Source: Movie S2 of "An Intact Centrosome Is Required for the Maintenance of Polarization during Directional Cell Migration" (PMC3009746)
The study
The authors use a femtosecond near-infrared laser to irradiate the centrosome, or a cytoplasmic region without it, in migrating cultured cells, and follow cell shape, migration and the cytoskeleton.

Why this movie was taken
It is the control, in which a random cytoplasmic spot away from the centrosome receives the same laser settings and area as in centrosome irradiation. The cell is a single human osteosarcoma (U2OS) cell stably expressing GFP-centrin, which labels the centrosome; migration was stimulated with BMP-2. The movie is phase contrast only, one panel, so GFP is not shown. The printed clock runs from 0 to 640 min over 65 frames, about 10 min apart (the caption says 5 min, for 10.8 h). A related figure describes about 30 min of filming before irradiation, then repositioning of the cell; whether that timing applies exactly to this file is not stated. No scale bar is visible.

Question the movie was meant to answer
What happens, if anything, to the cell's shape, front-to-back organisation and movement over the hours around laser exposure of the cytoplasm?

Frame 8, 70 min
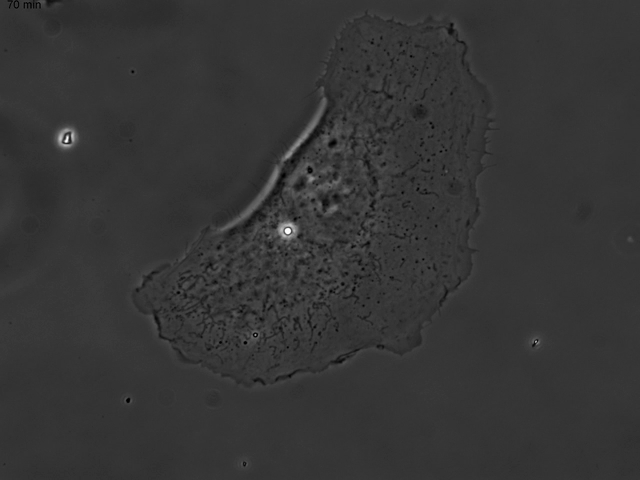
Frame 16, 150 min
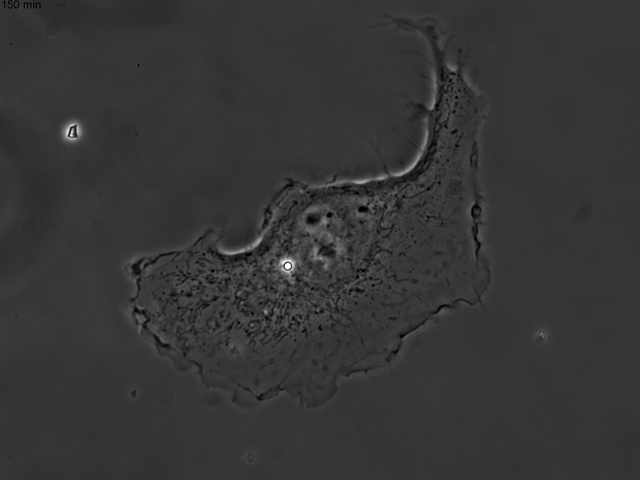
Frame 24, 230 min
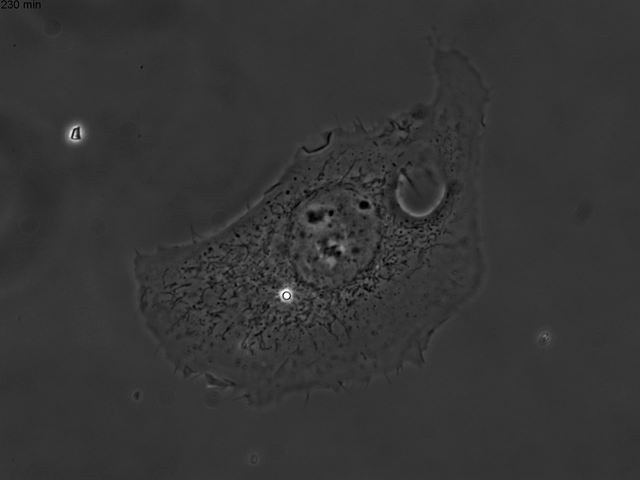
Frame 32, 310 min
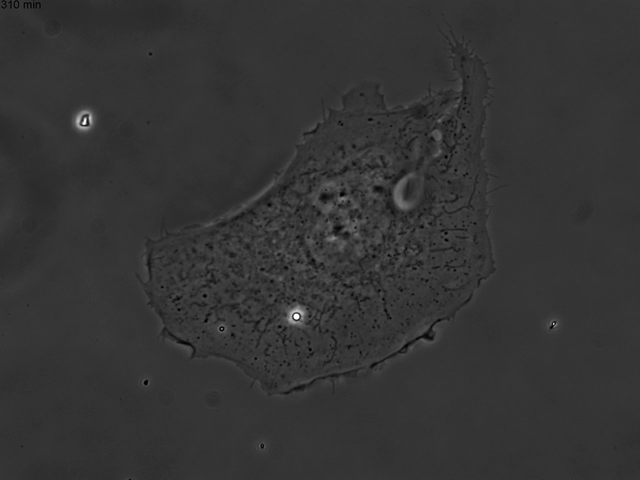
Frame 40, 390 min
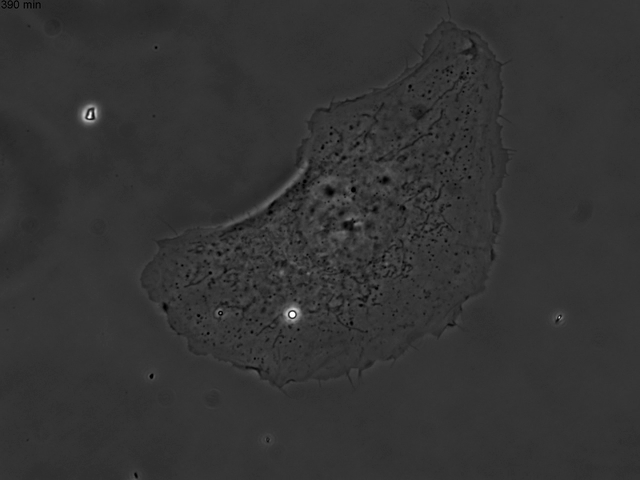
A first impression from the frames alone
The cell encloses a patch of substrate, lets the hole widen for about an hour, then erases it. Seen: the lamella and the re-spreading tail close around a bay, leaving a bright-rimmed hole by about 220 min. Dark strands cross it at 230 min but clear again, so this may be a failed first closure. The hole enlarges against the nucleus until 290 min, shrinks sharply by 310 min, breaks into small remnants on the tail side and is gone by 350 min, after which mitochondria lie across the site. The bright rim stays strongest on the nuclear side, and the last remnants trail toward the tail, so closure looks asymmetric. Known: transcellular holes in endothelium have actomyosin rims and are closed by lamellipodia. Guess: a single cell made a hole by contact with itself, then switched from rim tension to protrusion and perhaps fused its own lamellae. Self-contact normally might be expected to repel, and the fate of the joined membranes is not addressed.

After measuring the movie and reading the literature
Crawling cell closes around bare patch, then fills
In one control movie, a crawling bone-cancer cell spread a sheet up to its own tail and trapped what looks like a bare patch of dish; the hole roughly doubled in area, was then covered, and the seam beside the tail gaped once before it could no longer be seen.

What cannot be tested comes first. This is one event in one cell, filmed in phase contrast, with no membrane, actin or depth information. It shows where edges go, not whether membranes fuse or what force moves them.

A crawling cell usually fills its concave bays by spreading into them. Here one bay was trapped. After the rear retracted, a new sheet sprouted beside the nucleus (frame 17) and met the re-spreading tail, leaving a closed, bright-rimmed hole at frame 22. Its area rose about 2.2-fold by frame 30, with dips at frames 24 and 27, while its centre moved about 25 pixels inward; it then fell nearly six-fold in two frames.

The hole probably exposed bare dish. At frames 29-30 its texture equals open dish (0.014-0.015 against 0.017). At most earlier frames it was higher, 0.021-0.031, but open dish beside the bright edge of ordinary bays reads just as high (medians 0.018-0.044), so halo explains it. Smooth lamella margin also reads 0.020-0.024, so a very thin sheet is not excluded. Sheets that do enter the hole show clear edges.

The first reader's ending needs changing. The bright remnants toward the tail are mostly a slit opening along the seam as the tail thins. Bright seam area was 0 at frames 22-23, 355-445 pixels at frames 32-35, above control regions of those frames (at most 186), and 72 at frame 36. Pockets seen there earlier did not exceed controls. The hole's own remnant is a separate spot by the nucleus at frame 33. The contact was therefore still separable about ten frames after it formed. Afterwards no seam is seen, and elongated organelles lie over the old slit, but the tail had moved and none could be shown crossing the contact line. Fusion, overlap and tail withdrawal all remain possible.

Durations are uncertain by a factor of two, because clock, caption and Fig 3B disagree.

Neither of the other two movies showed an enclosed hole in the frames sampled; one open bay in Movie S1 simply filled. The passages of the paper read do not mention it: Fig S1F shows this cell after closure, and Fig 3B misses the hole. Nearest in print, endothelial tunnels widen and are resealed by lamellipodia-like extensions. What remains new is only how this hole formed and the gaping seam, seen once. It is a clear example of ordinary edge dynamics, of modest interest, with self-fusion unproven.

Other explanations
1. Vacuole or thin membrane window: against - the bay mouth is seen closing (f19-22), and entering sheets show their own edges. For - texture cannot exclude a thin smooth sheet. About 0.1.
The following concern only the fate of the seam, and are alternatives to each other.
2. Self-fusion by f36: for - no seam visible after f35, and elongated organelles lie over the old slit position (x about 428-452) at f37-40. Against - the seam gaped at f32-34, the tail moved and re-spread, and none could be shown to cross the actual contact line. About 0.2.
3. Overlap of lamella and tail: compatible; no double edge resolved after f36. About 0.35.
4. Tail edge withdrawn or remodelled and the space filled by lamella: compatible with tail thinning at f32-35 and re-spreading at f36-37. About 0.45.
5. Laser effect: Fig 3B places irradiation about 30 min in, long before. No unirradiated cell was available and the irradiation site in this cell is unmarked, so not tested. About 0.05.
6. Drift, dirt or repeated-frame artefact: excluded by the checks.

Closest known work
Nearest opened: PMC5490010 (passages). Endothelial transcellular tunnels reach about 10 um radius, carry an actomyosin cable and are resealed by lamellipodia-like extensions, not purse-string. Same: a transient hole in a single cell widens, then is covered by protrusion. Different: those open through the cell body under RhoA-inhibiting conditions; here the hole is a bay trapped by two arms of one crawling cell. Left as new: only this route to the hole, and the seam that gapes before disappearing, n = 1.
PMC8185649 (opened, passages): WAVE complex enriches at saddle-curved tunnel edges and forms rings in U2OS; a possible closing mechanism, not tested here.
PMC10959525 (not opened): tunnel expansion and caveolin-1. PMC7511357 (not opened): protrusions bridging matrix gaps.
Recalled lead, not found and not opened: Sumida and Yamada on self-contact elimination by membrane fusion around pillars (searches 13, 19, 28, 33). If correct, self-fusion would also be a known kind.

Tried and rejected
Texture-threshold segmentation of the hole failed in the halo gradient; not used. Bright-rim pixel count was swamped by granules; not used. Early seam pockets as a measured effect: rejected, not above control boxes at f25-31. Mitochondria as proof of fusion: rejected, crossing of the contact line not shown. The dark spot as a substrate landmark: rejected, camera-fixed dirt. Area at f21 not compared, since the bay was open. Literature searches for self-contact fusion returned nothing relevant.

